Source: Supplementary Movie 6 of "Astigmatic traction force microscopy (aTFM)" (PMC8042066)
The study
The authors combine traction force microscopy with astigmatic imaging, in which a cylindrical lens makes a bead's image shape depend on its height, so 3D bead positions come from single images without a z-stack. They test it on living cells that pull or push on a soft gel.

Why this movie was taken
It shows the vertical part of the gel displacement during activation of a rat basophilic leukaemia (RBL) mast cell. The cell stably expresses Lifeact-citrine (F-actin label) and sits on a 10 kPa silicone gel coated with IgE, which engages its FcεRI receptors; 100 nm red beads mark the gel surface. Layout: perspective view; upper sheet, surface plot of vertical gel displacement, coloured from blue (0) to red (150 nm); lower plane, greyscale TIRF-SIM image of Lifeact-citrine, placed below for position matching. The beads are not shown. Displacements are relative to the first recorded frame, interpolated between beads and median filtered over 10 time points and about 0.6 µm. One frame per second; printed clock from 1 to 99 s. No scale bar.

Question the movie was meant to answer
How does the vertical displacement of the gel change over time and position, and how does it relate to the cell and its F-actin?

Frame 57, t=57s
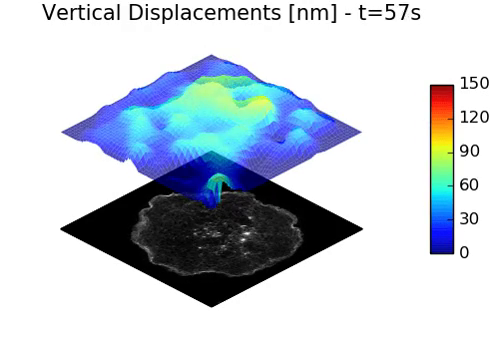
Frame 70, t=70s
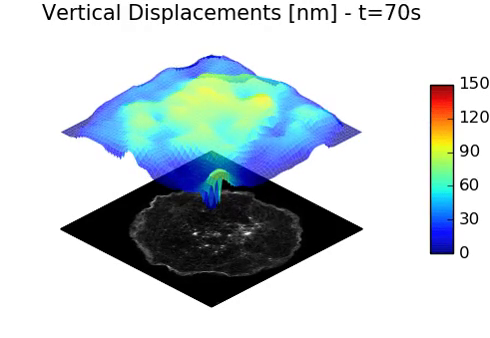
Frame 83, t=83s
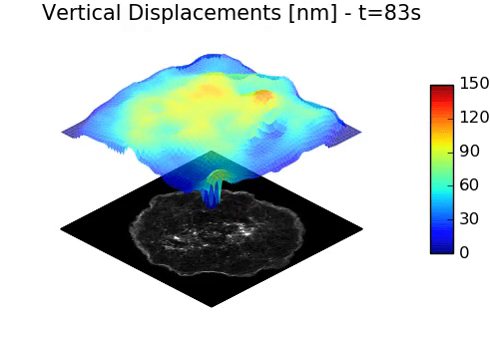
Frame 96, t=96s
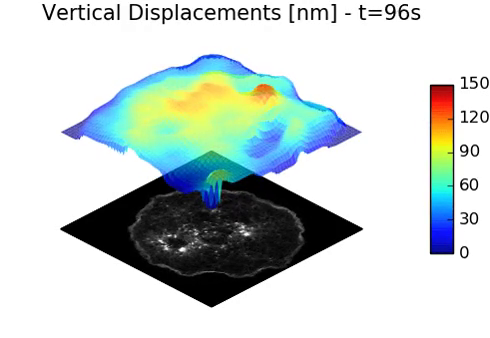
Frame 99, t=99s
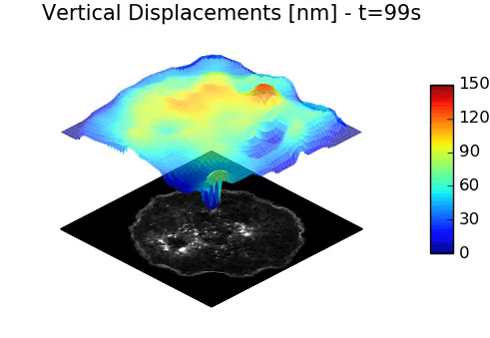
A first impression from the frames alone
A peak and a pocket sharpen together after spreading stops, with no matching F-actin accumulation. Seen: the peak beside the cluster climbs from about 100 to 120-125 nm and narrows into a dome. The adjacent pocket enlarges and deepens while most of the gel nearly levels off, and the cluster does not brighten in proportion. Established: uniform drift cannot lower one site while raising its neighbour, and normal forces on an elastic gel must balance if the cell is free above. Inference: the cell may pull at an adhesion and press down just outside it, as a torque-like or lever-like lamella, or as a protrusion pushing beside a tether. Elastic dimpling around a strong pull, or one mislocalised bead shaping each feature, is the main alternative.

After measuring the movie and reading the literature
Gel peak grows beside a lagging pocket
In the one mast cell filmed, one spot of soft gel rose faster while a neighbouring spot stayed behind, but upward pulling alone fits the pair within the stated error, so a downward push is not shown.

First, what speaks against the finding or could not be tested. It is one pair in one mast cell (1 of 1), with no cell-free control. Bead tracks, adhesion markers and an unloaded zero are unavailable, and my force fit with a free height offset crashed. A pull-only model already reproduces the surface, which the first reader named as refuting.

An activating mast cell on this gel draws the surface upward. Turning colour into height, with perspective rectified, gave a map consistent with the authors' normal-stress movie (r = 0.77 at 99 s), although the height scale was tuned on that agreement.

The peak is really in the display: 92 to 121 nm between 76 and 99 s, while the cell median goes from 70 to 80 nm. The pocket is weaker than described. It stays at 30-33 nm until about 91 s and ends near 22 nm, a fall below the 22 nm axial uncertainty. What grows is the gap to its rising surroundings, and the pocket was already low at 20 s. The F-actin cluster gains about 11% in the window, but it brightened nearly threefold between 44 and 76 s, so actin came first.

The stress movie is the best case for a push: a patch reaching the -150 Pa display limit between lobes above 100 Pa, building gradually. Against it, the pull-only model fits to 1.4 nm rms and misses the pocket by at most 18 nm, though the misfit does sit at the pocket and the model is flexible. Stress at the peak site flips sign around 84-85 s in the largest one-second jumps of the movie, over about 2.5% of the field, despite a ten-second median filter. That looks like one or a few beads switching state, although a sudden cell event is possible. A tall bump and a saturated stress patch lie in a corner outside the cell, and stress there fluctuates by 34-41 Pa in the window.

The one HeLa cell also shows a peak beside a trough, by eye, at the field edge.

The source paper plots the pattern (Fig. 3h, Movie 8), attributes late vertical motion to global contraction, and mentions a rotational moment for HeLa. It does not discuss this pair. Its surface panel appears to make the centre, not the dome, the highest point, and a possible axis transposition leaves positions relative to actin provisional.

Conclusion, for this cell only: uneven pulling with sparse-bead sharpening about 60%, bead error as main cause about 20%, a true local push about 20%. Seen: two sites diverge. Untested: why.

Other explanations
1. Real local push or lever between pulling sites, about 20%. FOR: three-lobed stress pattern (+108/-149/+145 Pa) building over 20 s, about three times the stated uncertainty; pocket and outer lobe change gradually. AGAINST: pull-only fit adequate; mean normal stress inside the cell +25 to +32 Pa, not balanced; stress rms outside the cell is 34-41 Pa in the window versus 48-58 inside; displacement is relative to frame 1, so negative stress could also be lost upward pull rather than push (inference).
2. One or a few mislocalised beads as main cause, about 20%; more likely as a contributor to the peak's sharpness. FOR: abrupt localised jump at 84-85 s; a hairpin bump of roughly 80 nm and a saturated positive stress patch in a corner outside the cell; raw single-bead scatter of tens of nm (Fig. 3d). AGAINST: the pocket spans several bead spacings and evolves smoothly. Bead positions are not shown.
3. Uniform drift or defocus: cannot make the difference between neighbours, but could set the absolute level and so the sign of weak stress. Untested (offset fit crashed). Few reference beads, as the cell nearly fills the field (inference).
4. Elastic dimple around a point pull: not needed separately; no negative height is seen.

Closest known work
Nearest paper opened: PMC8042066, the source itself (same data, stress map plotted, rotational moment noted for HeLa). Left as new: only the timing of this one pair in one RBL cell.
Seen as search results only, not opened: PMC5056408 (confocal reference-free TFM, in- and out-of-plane tractions); PMC3762859 (3D Fourier TFM; cells on planar surfaces exert in- and out-of-plane stress); PMC10799850 (refractive-index TFM, shear and normal tractions); PMC6405992 (actin patterns in activating RBL cells); PMC6946705 (microparticle TFM in immune cells). Same: out-of-plane tractions or RBL actin reorganisation. What differs cannot be judged beyond titles and openings, none of which mentions this sequence. The rotational-moment paper that aTFM cites (ref. 32) was not found in the open search, so absence from the literature is not shown.

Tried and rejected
Plain colour inversion without perspective correction gave unreliable pocket minima (0-5 nm) and false 149 nm peaks; discarded. Silhouette matching for the height scale used slightly misplaced corners and favoured the smallest scale tested, 0.1 px/nm, against the 0.33 I adopted from agreement with Movie 8; the heights come from colour and do not depend much on it, but plan positions do. Matching the Fig. 3e height profile to settle orientation was inconclusive: best match a column (r = 0.94), best row r = 0.83. The offset-included force fits crashed with no calls left. The free fit has rms 0.0, so it overfits and is not evidence for push.

